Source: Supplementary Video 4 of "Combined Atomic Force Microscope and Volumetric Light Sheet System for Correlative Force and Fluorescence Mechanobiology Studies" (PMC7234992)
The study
The authors combine a light sheet fluorescence microscope with an atomic force microscope (AFM), to image living cells while measuring the forces they exert, including during phagocytosis by macrophages.

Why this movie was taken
It is a fixed-plane experiment on one live RAW 264.7 mouse macrophage expressing HaloTag F-tractin labelled with JaneliaFluor 549, which reports F-actin (brighter colours, higher intensity). An IgG-coated bead, about 6 µm wide, on an AFM cantilever is held within about 0.5 µm of the cell top for 1800 s as a phagocytic target. Top panel: side view (x-z), top of the cell upwards; the bead channel does not appear to be shown. Bottom panel: force on the bead (nN) against time (s); negative is downward, towards the cell. Images were recorded at 1.25 per second, but the movie has only 252 frames, so its frame interval is uncertain. Scale bar probably 5 µm, as in related figures; not stated for this movie.

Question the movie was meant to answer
How does F-actin change near the bead and elsewhere in the cell over time, and how do any changes relate to the force on the bead?

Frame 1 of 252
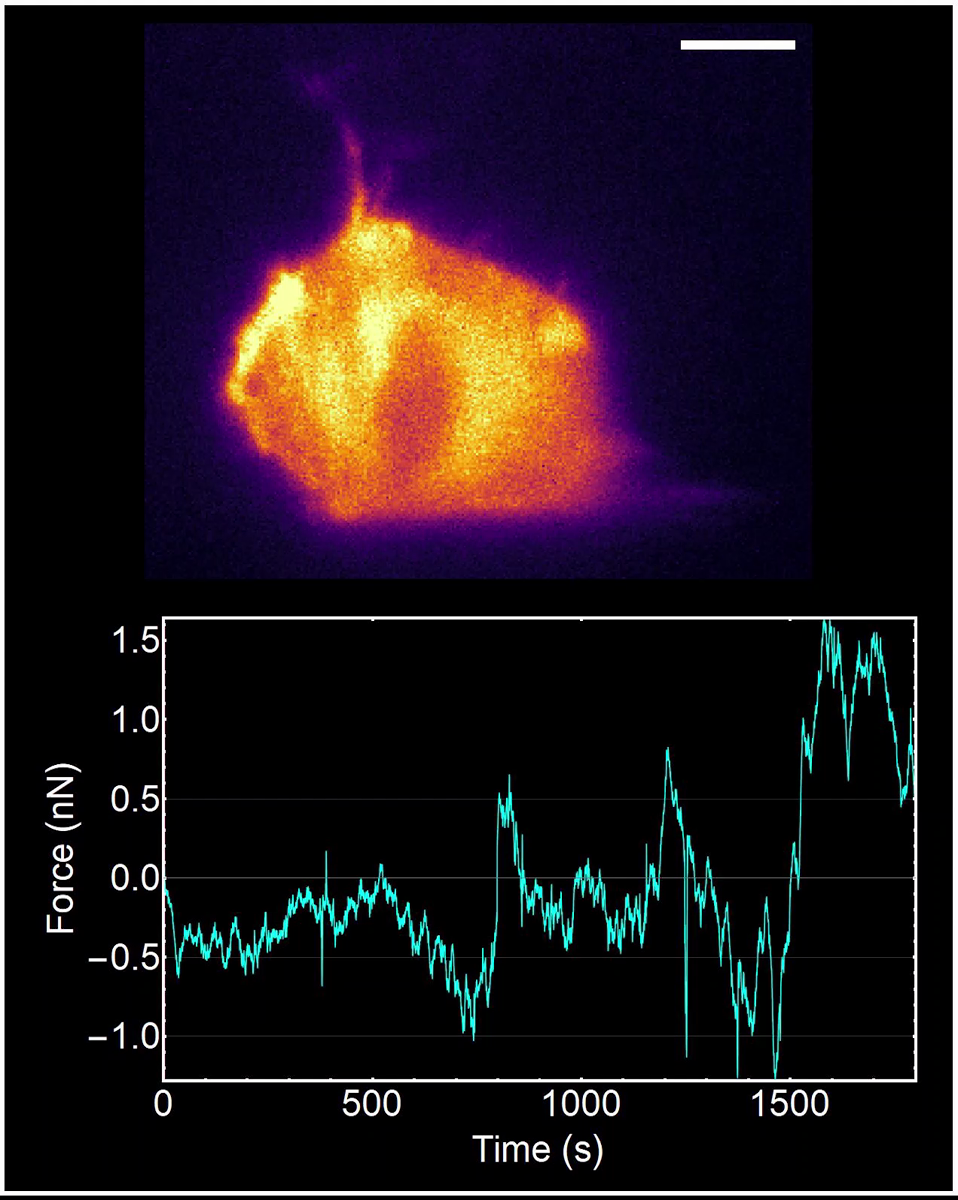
This is a RAW 264.7 macrophage, a professional phagocyte, presented with an IgG-coated bead it can try to engulf. In macrophages generally, Fcγ receptors bind the IgG and signal through Src-family kinases and Syk to Rho-family GTPases and Arp2/3. Branched actin then pushes membrane around the target as a phagocytic cup, while actin turnover and myosin contractility help draw it inward. Because the bead is fixed to a cantilever, the experiment can ask whether remodelling of F-actin, reported by F-tractin, accompanies pulling (negative force) or pushing (positive force).

The cell is already adherent and polarised, with a flat base on the substrate, a thin basal extension to one side and a domed top. F-actin is concentrated in cortical patches on one flank, at the apex and at the opposite shoulder; the diffuse interior signal probably includes unbound reporter. The dim central oval is probably the nucleus, which would exclude F-actin. A thin, actin-containing process rises several micrometres from the apex, perhaps a filopodium or a ruffle seen edge-on. It may be exploring the bead, but the bead is not shown, so contact is unproven. No cup is evident. The full force trace is already drawn; it starts near zero and soon turns negative, suggesting early downward pulling.

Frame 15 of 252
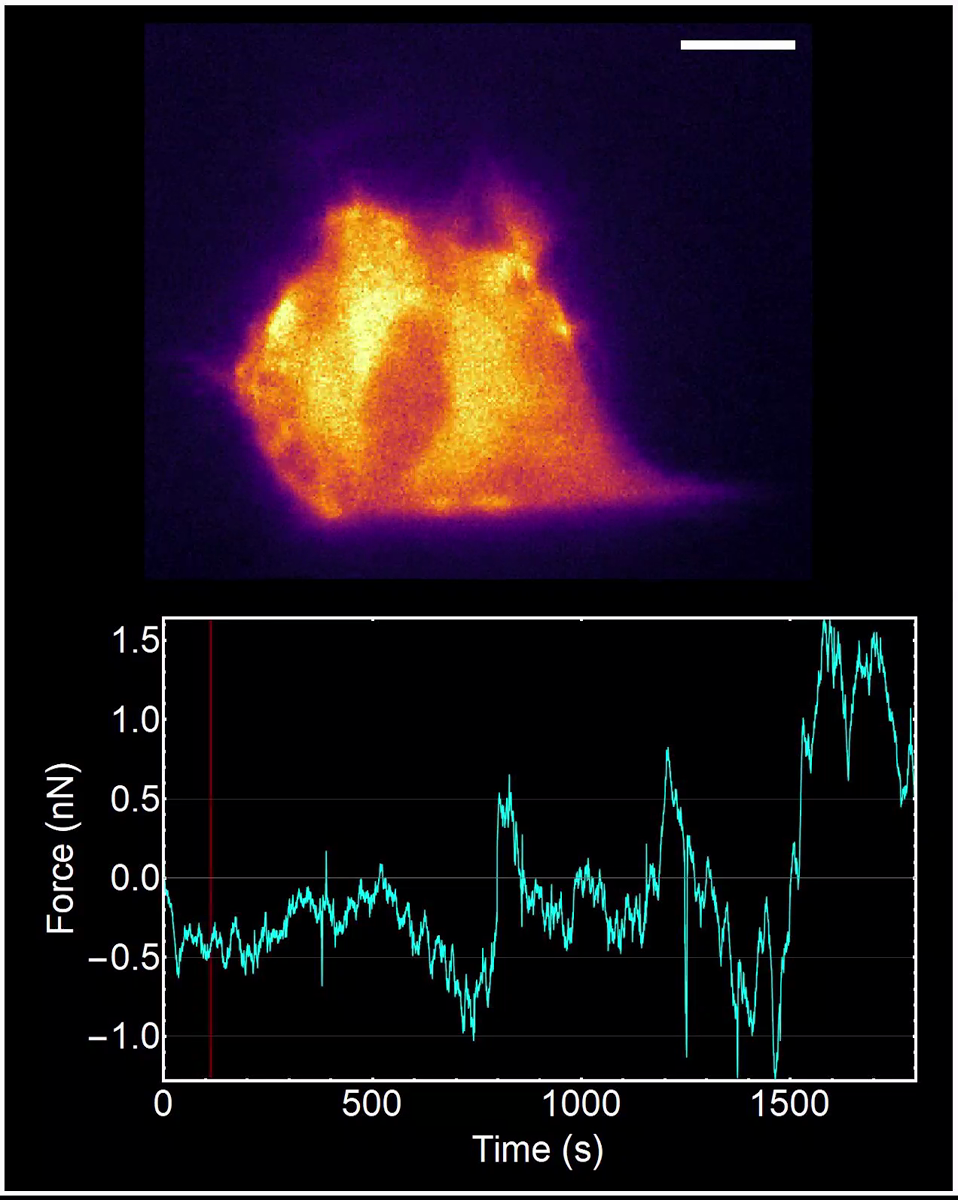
The macrophage is shifting its actin-driven protrusion across its upper surface while pulling down weakly on the bead. By the cursor, about 110 s have passed. The tall apical process loses about 2.5 µm (if the bar is 5 µm) within the first 8 s, by shortening or leaving the plane, and is mostly gone by about 40 s, leaving a broad apical mound. The opposite shoulder then builds F-actin in bursts: a dense patch forms, fades within tens of seconds and re-forms with thin projections above it. Such turnover suggests repeated local assembly and disassembly, probably ruffling, though movement through the plane could add to it. The large flank patch brightens for about 30 s and then shrinks, but small side projections still come and go, so activity is not confined to the top.

The two raised areas now flank a shallow dip roughly as wide as the bead. This could be an early cup, but the bead is unseen and ruffles could make the same shape.

Force falls to about −0.6 nN near 35 s, well after the process first shortens and close to the loss of what remains, then fluctuates between about −0.3 and −0.5 nN. The later shoulder bursts bring no comparable pull, so F-actin brightness and force are not simply coupled.

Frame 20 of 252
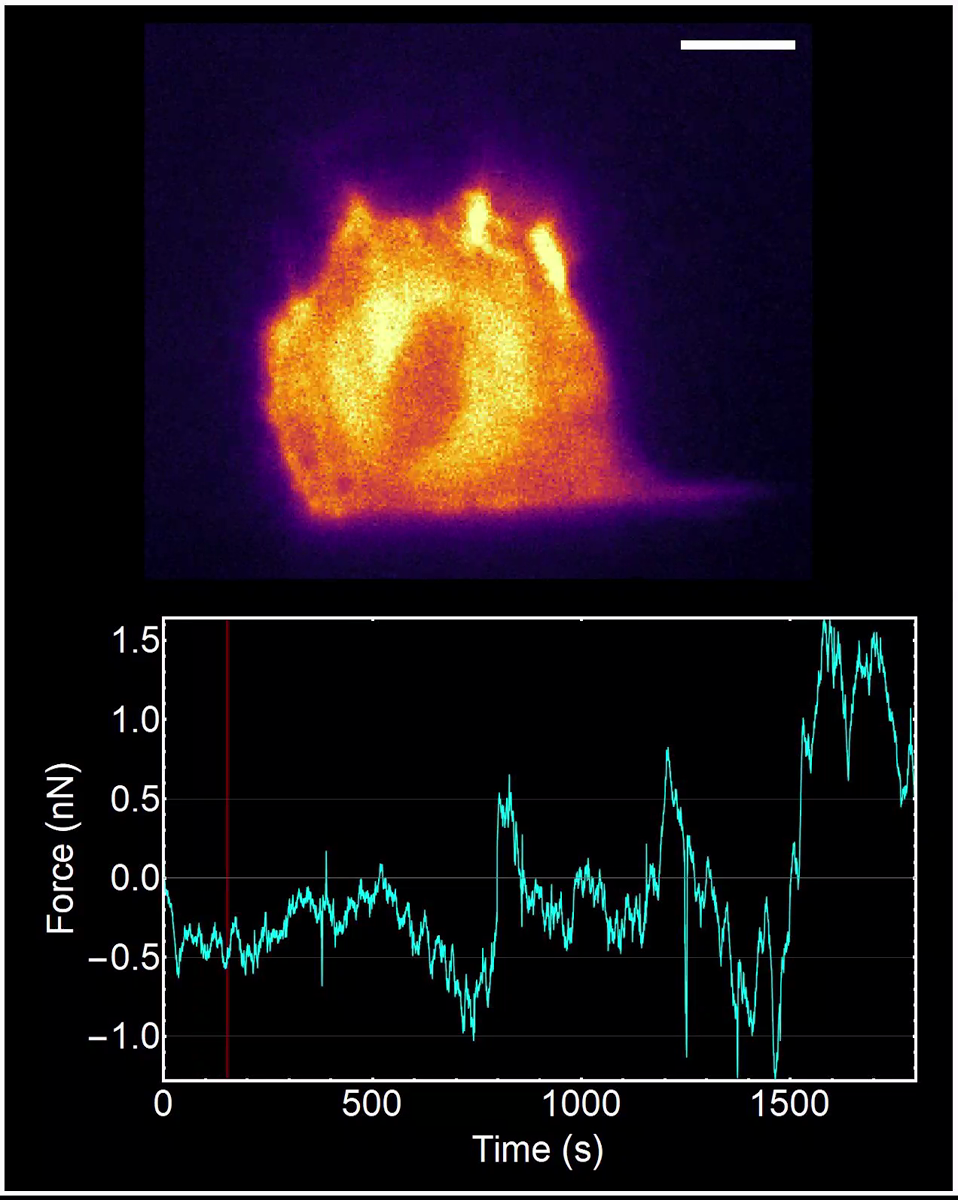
The macrophage is concentrating new F-actin at its upper shoulder, probably by Arp2/3-driven ruffling. Over about 40 s, a faint, veil-like protrusion there gains a dense F-actin patch near its base, which brightens and moves outward. A second, thinner projection rises beside it, with an actin-poor pocket between them. By about 150 s, this pocket has closed or left the plane, leaving two intense upright bands about 3 µm apart if the scale bar is 5 µm. Ruffles folding together, perhaps macropinocytosis, would fit, as would part of a cup rim.

The broader dip between the apex and shoulder persists, but its floor gains no comparable F-actin, so a bead-hugging cup remains unproven.

The opposite flank draws in by about 1 µm, losing its bright patch and side projections, while the nucleus and cell body shift toward the active shoulder. This suggests repolarisation, perhaps with myosin-driven retraction.

Force briefly eases, then returns to about −0.55 nN. The modest extra pull coincides with the brightening but hardly exceeds earlier fluctuations.

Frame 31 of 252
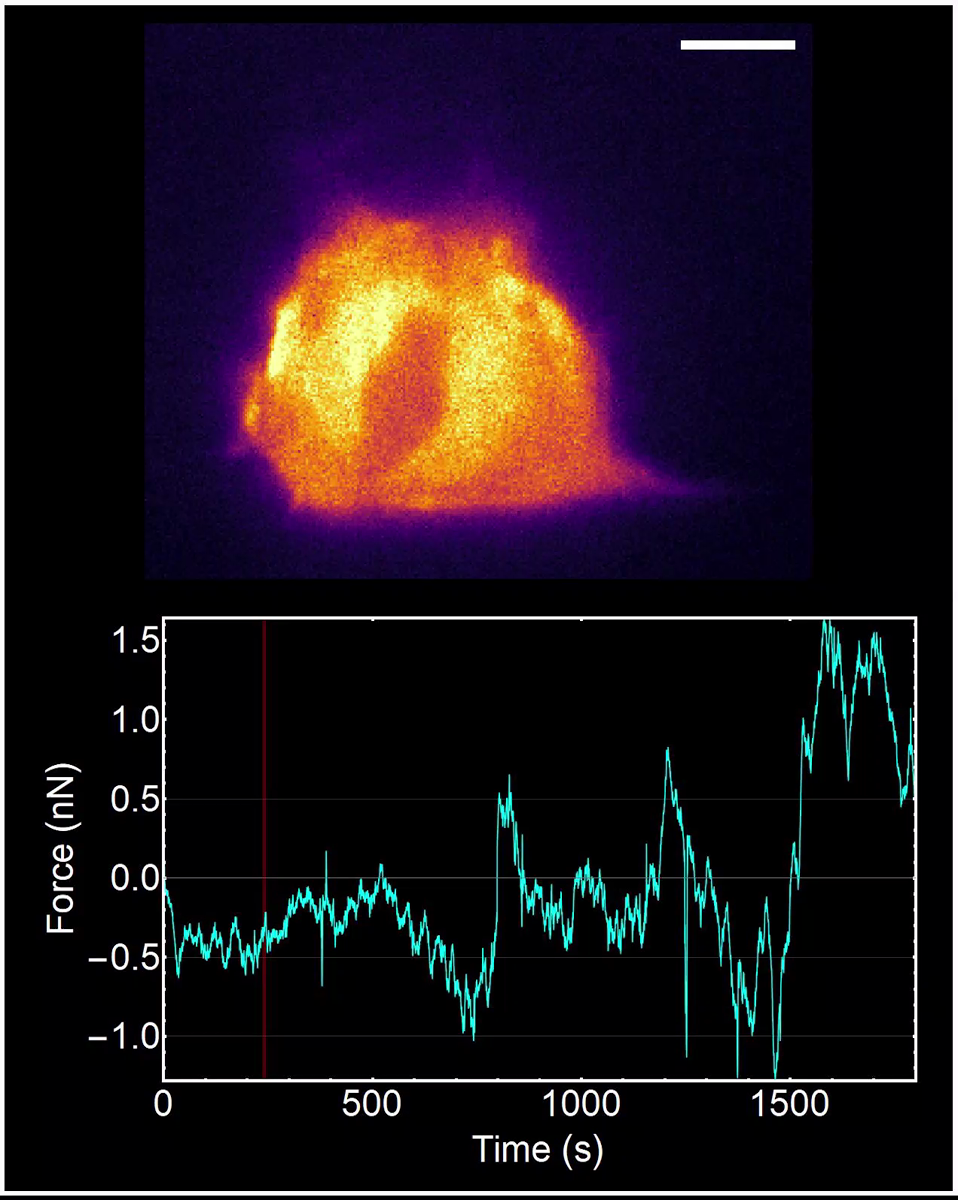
The macrophage moves its main F-actin assembly away from the upper shoulder and back to the opposite flank. The two shoulder bands break up and fade by about 180 s; a patch that flares there later lasts only tens of seconds. Meanwhile, a new cortical band forms on the flank. Its brightest part shifts toward the base, where the edge bulges and sends out a short side projection, probably a travelling ruffle fed by local Arp2/3 activity. The flank then extends and the nucleus shifts back toward it, so the earlier apparent repolarisation was temporary.

A brief F-actin patch at the substrate-facing surface could be a podosome or adhesion-related assembly. By about 240 s, the apical dip has largely levelled out, which weakens the case for a stable cup, although a cup outside this plane remains possible.

Force fluctuates between about −0.6 and −0.25 nN, ending near the weaker value. The strong flank assembly therefore brings no sustained increase in downward pull, as expected if it does not engage the bead.

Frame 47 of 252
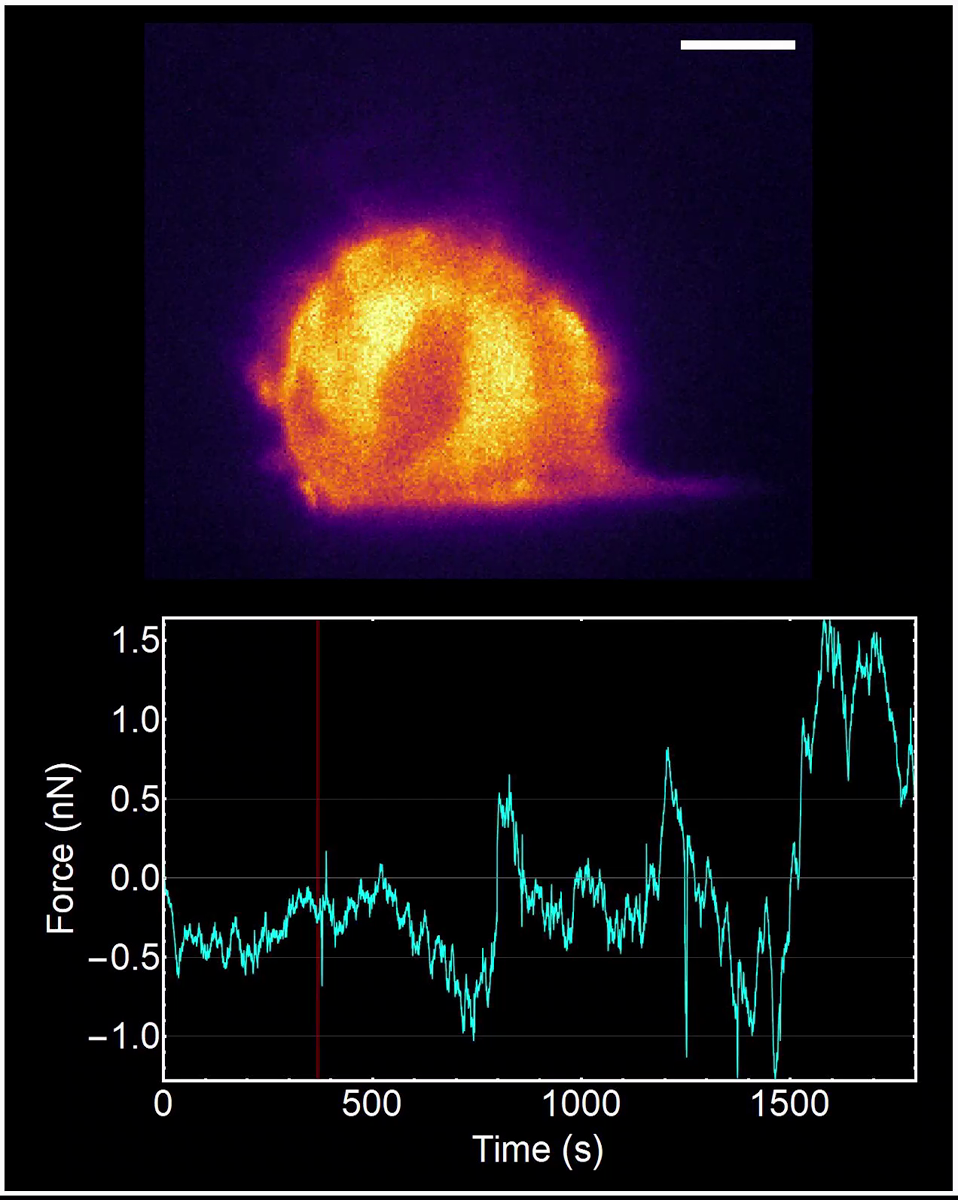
The macrophage runs two short-lived F-actin assemblies and then relaxes into a smoother dome, while its pull on the bead weakens. At the upper shoulder, a dense patch flares near 260 s and gives way within about 20 s to a thin upright process. A steep, F-actin-rich blade follows near 305 s, then collapses to a thin cortical rim by about 330 s. This fits repeated Arp2/3-driven ruffling, though movement through the plane could contribute. On the opposite flank, the bright band moves down toward the base, where scattered patches peak near 345 s and then fade; they may be a travelling actin wave or adhesion-related assembly.

The apex stays fairly flat between low corners, then rounds by 370 s, so no cup persists in this plane. Lower flank retraction suggests cortical contraction, while the basal extension persists.

Force eases from roughly −0.35 to −0.1 nN, then dips to about −0.25 nN. The shoulder blade appears during this easing, so ruffling here does not strengthen the pull; weaker attachment or upward pushing could explain it.

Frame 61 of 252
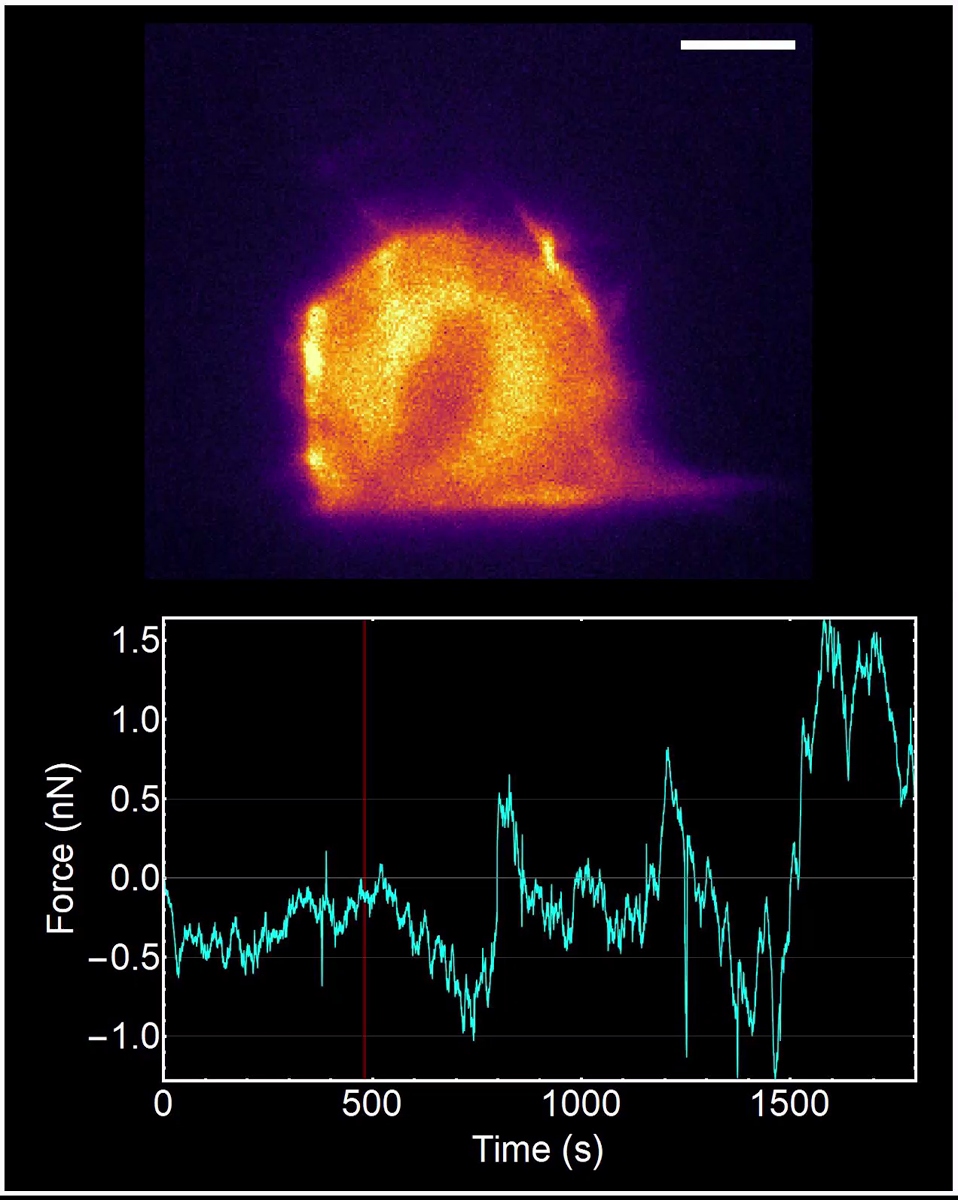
The macrophage shifts its body toward the basal extension while its upper surface flattens between two actin-bearing corners. First, between about 375 and 400 s, a bright F-actin patch travels 2–3 µm down the shoulder side (if the bar is 5 µm) and then disperses, probably a ruffle. From about 425 s, thin processes rise from the two corners, roughly 5–7 µm apart. By about 480 s, the shoulder-side one has a dense F-actin base. The flat apex could be pressed against the bead or be the floor of a shallow cup, but it gains no F-actin band.

On the opposite flank, a basal F-actin patch peaks near 425 s and fades by about 465 s, while side projections withdraw. The flank then straightens into a taut, F-actin-rich edge about 1.5 µm further in, the nucleus moves the same way, and the cell widens above the extension. Actomyosin contraction with spreading opposite would fit.

Force spikes to about −0.7 then +0.17 nN near 380–390 s, while the shoulder patch is moving. The spikes last only seconds, so bond rupture or a disturbance is more likely than this slower remodelling. Pull then reaches about −0.4 nN and eases to −0.1 nN, so flank contraction does not load the bead.

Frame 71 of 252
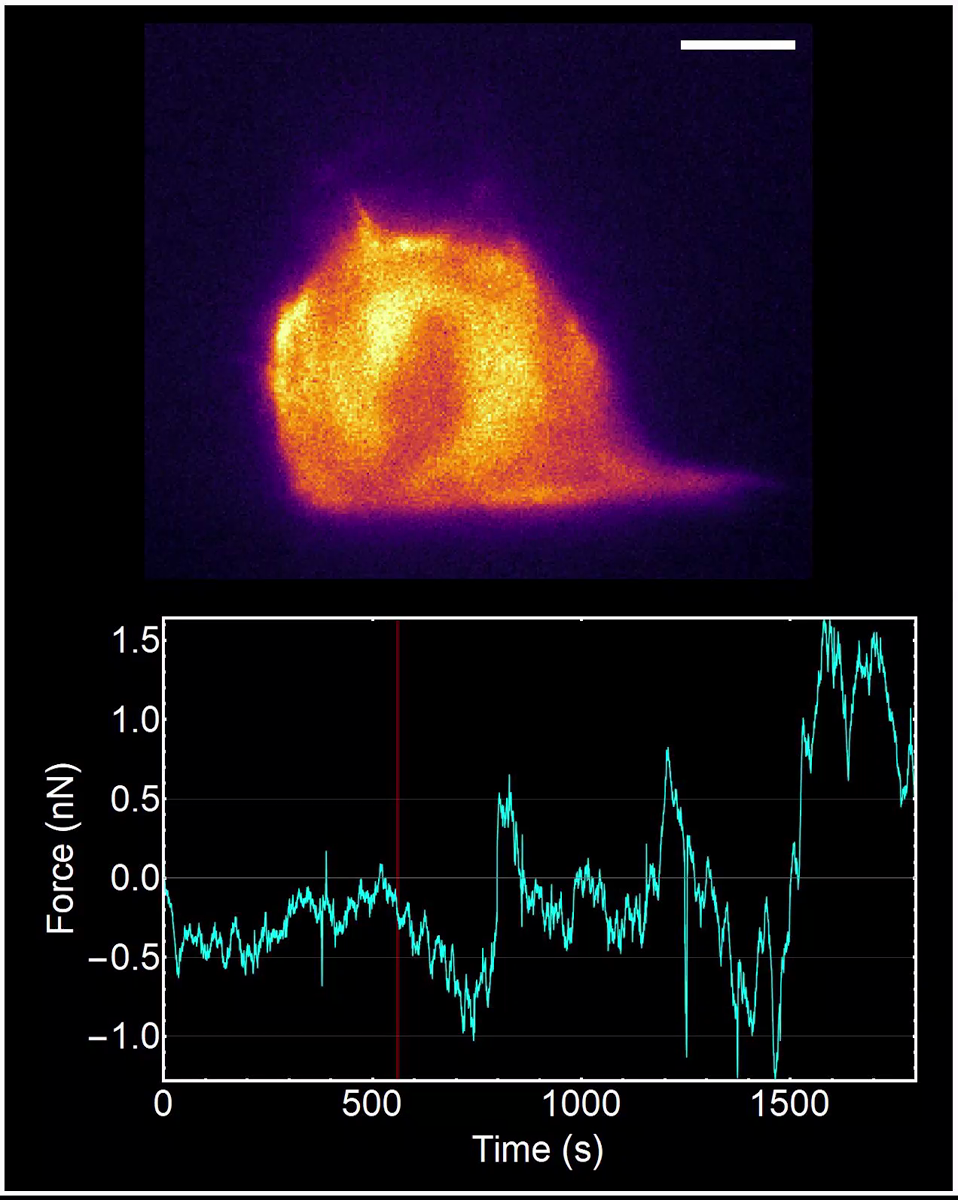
The macrophage moves its F-actin assembly back toward the flank and apex as its pull on the bead begins to rebuild. At the shoulder, the actin-rich base of the thin process rises, swells into a blunt knob by about 520 s, then disperses. The opposite apical corner flares near 535 s but fades within about 10 s to a short spike, typical of transient ruffles, though movement through the plane could contribute.

The taut flank softens: its basal patch fades while its upper part bulges outward with a broad cortical band. The flank regains about 1 µm and the nucleus follows, so the earlier shift toward the basal extension was temporary.

By 560 s, the flat apex gains a modest F-actin band between its corners, better support for bead contact or a shallow cup than before, but still not proof. Force peaks near +0.1 nN around 520 s, then falls to about −0.3 nN. This timing is compatible with actin at the apex engaging the bead, but the flank assembles actin over the same interval.

